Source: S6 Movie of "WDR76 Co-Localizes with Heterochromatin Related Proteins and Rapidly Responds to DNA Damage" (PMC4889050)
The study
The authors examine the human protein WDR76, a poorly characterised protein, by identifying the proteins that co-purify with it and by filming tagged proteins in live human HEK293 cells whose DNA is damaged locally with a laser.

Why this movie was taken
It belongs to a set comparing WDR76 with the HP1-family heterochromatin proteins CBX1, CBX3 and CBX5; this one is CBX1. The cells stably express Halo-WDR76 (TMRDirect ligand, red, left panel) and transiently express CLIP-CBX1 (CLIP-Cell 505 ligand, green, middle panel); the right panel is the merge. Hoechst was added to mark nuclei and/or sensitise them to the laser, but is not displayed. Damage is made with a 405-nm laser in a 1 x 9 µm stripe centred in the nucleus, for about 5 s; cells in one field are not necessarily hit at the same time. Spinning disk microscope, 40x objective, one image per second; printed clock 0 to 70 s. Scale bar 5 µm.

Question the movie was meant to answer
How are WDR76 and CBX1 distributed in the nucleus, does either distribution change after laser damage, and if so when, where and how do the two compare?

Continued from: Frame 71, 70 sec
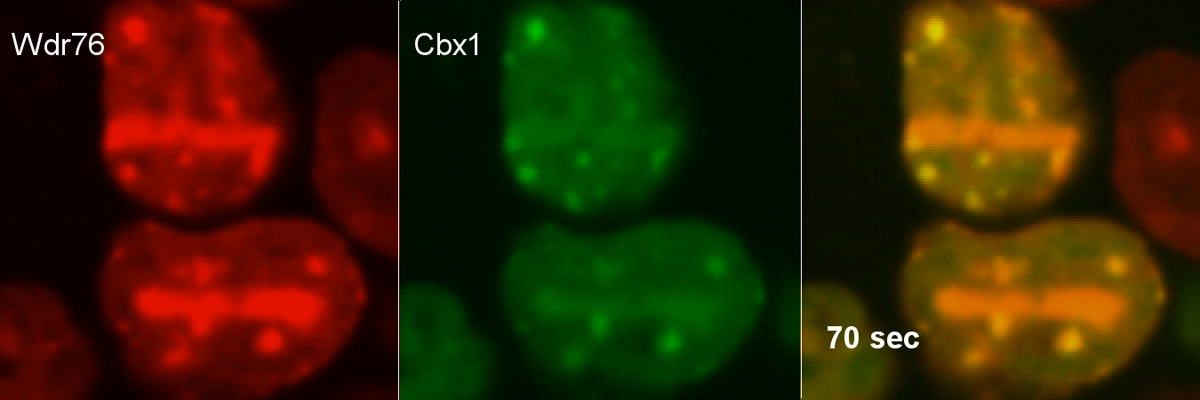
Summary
WDR76 behaves as a mobile nuclear protein that damaged chromatin captures strongly, while CBX1 stays mainly on heterochromatin and gathers on the damage only weakly. At 0 s both are nuclear, with a diffuse pool and many shared foci; some WDR76 patches contain little CBX1. The laser probably reaches the upper nucleus by 1 s, when CBX1 drops in a band, followed by WDR76 at 2 s; the lower nucleus repeats this at 5 and 6 s. In each, the strip loses roughly a fifth to a quarter of CBX1 and more than a quarter of WDR76, most simply by bleaching. WDR76 then rises along the strip, exceeding its surroundings by about 4 s in the upper nucleus and 7–8 s in the lower; stripes are plain by 6 and 10 s. They strengthen to about 18–25 s while WDR76 falls in nucleoplasm and several foci, but not in an unexposed neighbour, so existing protein is redistributed. From 25 to 70 s the stripes persist without visible net release, although display saturation could hide slow changes. CBX1 refills the strip and exceeds its flanks slightly by 9–10 s, rising to about 20% in the lower nucleus and about 10% in the upper, mostly by 35–44 s, while its foci persist, somewhat dimmed.

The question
The movie answers for both proteins, with CBX1 the weaker case. Before damage most CBX1 foci also contain WDR76 (0 s). After exposure both first dim in a strip (1–2 s; 5–6 s). WDR76 then accumulates strongly on the track within seconds (5, 6 and 10 s) and remains there (25, 44 and 70 s). CBX1 accumulates in the same place, but more slowly and much less (10, 18, 35 and 70 s). Leakage from WDR76 is unlikely, because a nucleus with WDR76 but no CBX1 shows nothing in the CBX1 channel, and refilling after bleaching cannot lift the strip above its surroundings. The two therefore respond to different degrees despite co-localising, but the movie does not test direct binding. Only two nuclei respond, and their laser times are inferred from the sudden dimming.

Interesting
CBX1 dims on exposure in both nuclei before it gathers there. Bleaching with rapid exchange is likeliest: in the companion movies CLIP-tagged RPA1, CBX3 and CBX5 also dim at exposure, RPA1 by only about 8%, so extra loss of HP1 proteins from the strip is possible. Confidence in the drop is high, in its cause low; a free CLIP control, a differently tagged CBX1 and exposure without Hoechst would separate these.

CBX1 keeps rising on the damage after WDR76 seems steady. Either different damage-induced sites fill at different rates, or the saturated display hides a continued WDR76 rise. Confidence in the CBX1 rise is moderate to high, in the difference in timing low; unsaturated imaging, and CBX1 mutants lacking chromodomain or chromoshadow function, would test this.

WDR76 leaves a narrow gap in the lower stripe, visible from about 18 s to the end. A compartment with little damaged or accessible chromatin, perhaps near a nucleolus, could cause it. Confidence is low to moderate; co-imaging histone, nucleolar and DNA-damage markers would help.

